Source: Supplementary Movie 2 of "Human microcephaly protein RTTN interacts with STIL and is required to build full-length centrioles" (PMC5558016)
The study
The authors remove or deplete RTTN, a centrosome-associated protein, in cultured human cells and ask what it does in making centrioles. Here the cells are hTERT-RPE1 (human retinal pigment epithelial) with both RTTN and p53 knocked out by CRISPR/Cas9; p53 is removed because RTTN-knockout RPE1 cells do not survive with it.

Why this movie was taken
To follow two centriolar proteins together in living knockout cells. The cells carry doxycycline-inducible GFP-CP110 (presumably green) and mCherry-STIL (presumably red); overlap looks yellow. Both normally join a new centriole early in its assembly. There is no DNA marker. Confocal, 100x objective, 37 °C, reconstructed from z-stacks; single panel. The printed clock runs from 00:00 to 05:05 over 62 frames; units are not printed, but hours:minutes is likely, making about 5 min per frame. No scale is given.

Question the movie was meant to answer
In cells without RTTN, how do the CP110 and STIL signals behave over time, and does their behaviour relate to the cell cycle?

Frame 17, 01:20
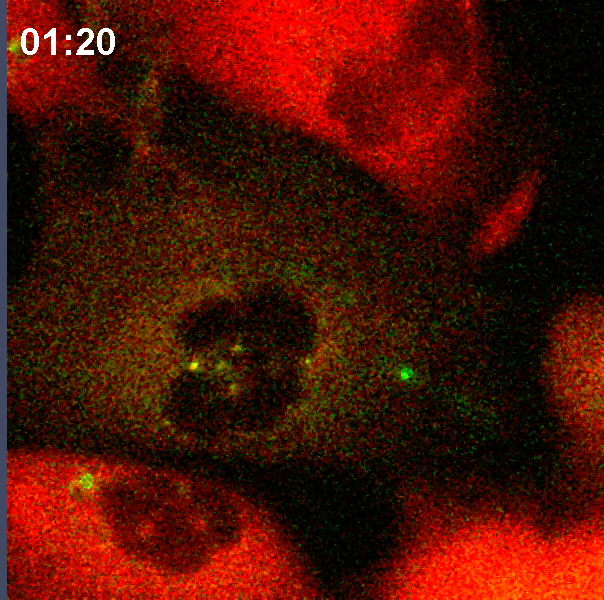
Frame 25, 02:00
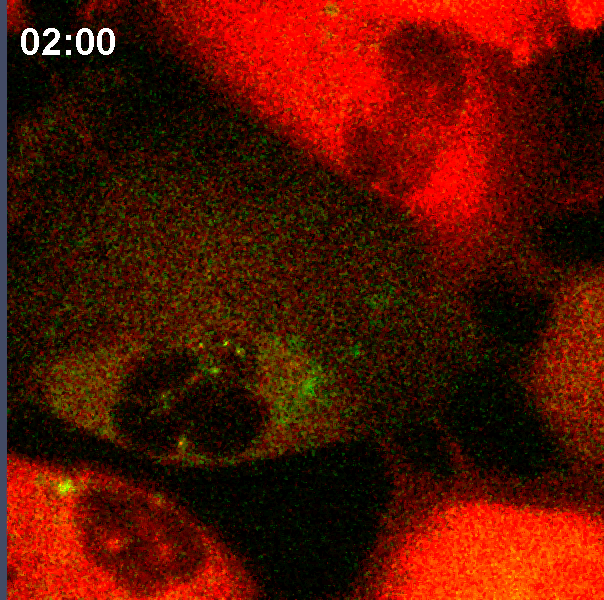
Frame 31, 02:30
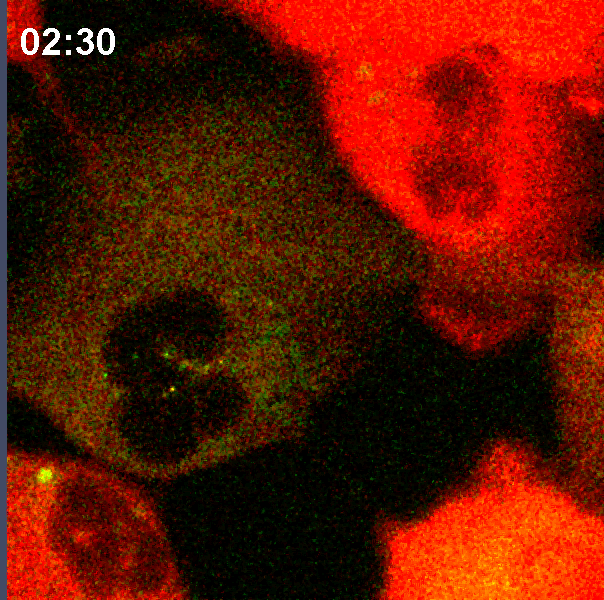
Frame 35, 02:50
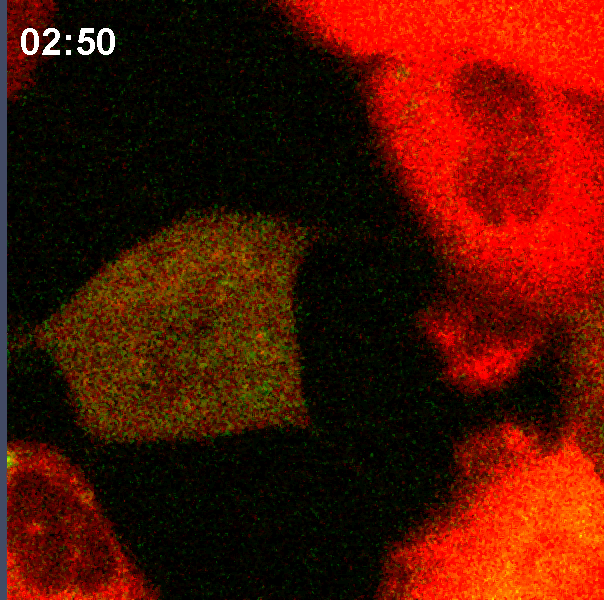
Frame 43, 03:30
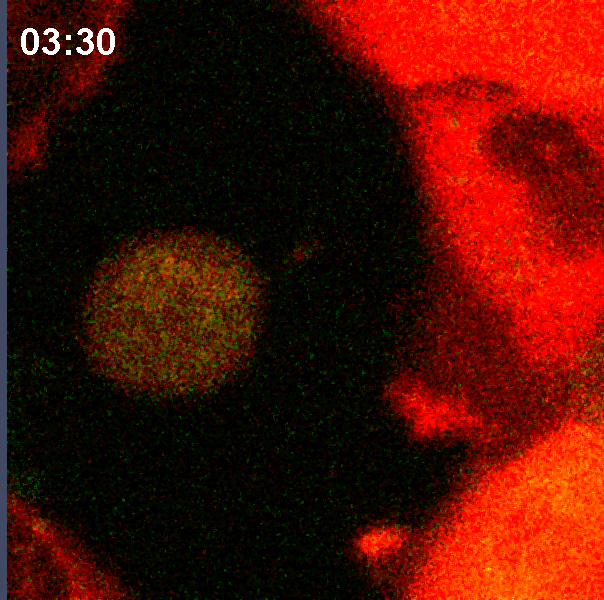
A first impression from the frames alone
STIL fills the nucleus about one frame before CP110. Frames: at 02:35 both proteins are sharply excluded from the nuclear lobes. At 02:45 the lobes carry clear STIL signal but still little CP110. At 02:50 both proteins are nearly even across the cell. Established: STIL is not smaller than CP110, and some mitotic regulators such as cyclin B1 enter the nucleus just before envelope breakdown. Inference: STIL may be imported in late prophase, or CP110 may be held in larger cytoplasmic complexes while the envelope becomes partly permeable. A nuclear prophase pool of a cartwheel factor is not predicted by the background. It rests on one frame in one cell, and a cleaved mCherry fragment could contribute.

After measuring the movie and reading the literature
STIL enters the nucleus before CP110 at mitosis
In the one dividing cell that could be scored, which lacks RTTN, the tagged centriole protein STIL almost filled the nucleus while a second tagged centriole protein, CP110, was still shut out, and CP110 followed within five minutes.

When a human cell enters mitosis its nuclear envelope loses its barrier and excluded proteins flood in. The first reader saw one frame in which mCherry-STIL had flooded in and GFP-CP110 had not. This is there, in the only mitotic entry with both proteins (1 of 1). In the nuclear lobes STIL stood at 0.16-0.19 of its cytoplasmic level for four frames and jumped to 0.85-0.97 at 02:45, while CP110 stayed at 0.08-0.12. Five minutes later CP110 was at 0.86. Single-channel pictures show the same.

What the finding most needs is missing: a second cell, swapped tags, an envelope marker, size tracers and an RTTN-positive control. The cause is untested.

The chief technical danger is that green was scanned before the envelope broke and red after. I measured the delay from the moving nucleus: red is later by 0.030 frame [0.007-0.059], about 2-18 seconds, and the control with a one-frame delay returned 1.036. The direction is the one the artefact needs, but the window is short for STIL to fill the nucleus evenly. The earlier outline test gave no red lag but is biased by a slightly larger red mask.

A tag fragment is the other concern. Freely diffusing mCherry would already have been nuclear, and red/green falls from 2.32 to 0.59 after anaphase, as expected of degradable STIL. Against this, brighter neighbours do carry red in interphase nuclei, and some red persists, so a minor fragment or high-expression effect remains open.

I conclude that the two tagged species probably entered at different moments in this cell. Size alone predicts the opposite order, since STIL is heavier (established). Either CP110 is held in larger complexes while the envelope leaks, or STIL is specifically let in; the movie cannot choose. STIL equalled but did not exceed its cytoplasmic level, which slightly favours the first.

Movie 1 lacks STIL; its single mitotic cell shows CP110 entering late and abruptly, just before chromosomes scatter.

The paper uses the movie for disappearance of procentriole bodies. Its Supplementary Fig. 4b goes from 160 to 210 minutes, omitting the 165-minute frame, and keyword searches of text and review file found no nuclear entry. The nearest work opened shows early prophase loss of the nuclear barrier in chicken cells. What is left as new is the order of STIL and CP110, in one cell: a credible new case of a known kind of event.

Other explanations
1. Sequential scan, envelope breaking between green and red. For: measured red lag is slightly positive, 2-18 s; Methods give no scan order. Against: breakdown would have to fall in that window of a 300 s interval and STIL reach 0.85-0.97 within it, evenly. About 0.05.
2. mCherry-containing fragment. For: interphase red N/C (0.16-0.19) is 2-3 times green; nuclei of brighter neighbours are not empty (145-180 counts against a partly saturated cytoplasm of 195-227), so some red species can be nuclear in interphase at high expression. Against: a freely diffusing fragment would already have been nuclear in the central cell; red/green falls from 2.32 (f48) to 0.59 (f58) after anaphase, so most red behaves like degradable STIL. That ratio also rises from about 2.0 to 2.5 during mitosis as green falls, and about a quarter of it remains at f58, so a minor stable fragment is allowed. A mid-sized fragment keeping a degradation signal is not excluded. About 0.10.
3. Monomer-size leakage: predicts CP110 first or together. Disfavoured.
4. Focus change: excluded, the green hole is sharp in the same frame.
5. Overexpression effect of doxycycline-driven STIL: open.

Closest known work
Nearest opened: PMC8823707. In chicken DT40 cells the nuclear barrier is lost early in prophase, 3xGFP-NLS leaks while lamin B1 looks intact, and cytoplasmic proteins reach chromatin before full breakdown. Same: entry before full breakdown. Differs: species, synchronised CDK1 release, no STIL/CP110 passage returned. Left as new: the order of two named centriole proteins, in one human cell.
PMC5833631 (opened; review): at breakdown CDK1 moves STIL from centrosome to cytoplasm; STIL is gone by anaphase. No nuclear entry before breakdown in the passages read.
PMC6777370 (opened; live endogenous STIL): no match for nuclear, NEBD or prophase.
Abstracts only, not opened: PMC13434721, cyclin B1 translocation into the nucleus before mitosis; PMC9442473, fly Ana2/STIL diffuses faster as Cdk/Cyclin activity rises.
Older STIL and nuclear-pore papers could not be reached (a check for one).

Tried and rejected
- Automatic masks for f20-29 merged lobes with background; those rows of a check are not used.
- Line-edge timing was too noisy. Outline timing has a size bias and is now secondary to nuclear-position timing.
- Red-green spot pairing: median gap 2 px, but the upper quartile was above 9.6 px, so many pairs are mismatches; not relied on.
- My first neighbour boxes were misplaced. Redone; I had called neighbour nuclei dark, which was wrong: they carry substantial red.
- Movie 1 GFP after f25 is measured over chromosomes, so not barrier data.
- Nuclei after division exclude both proteins; no order taken.

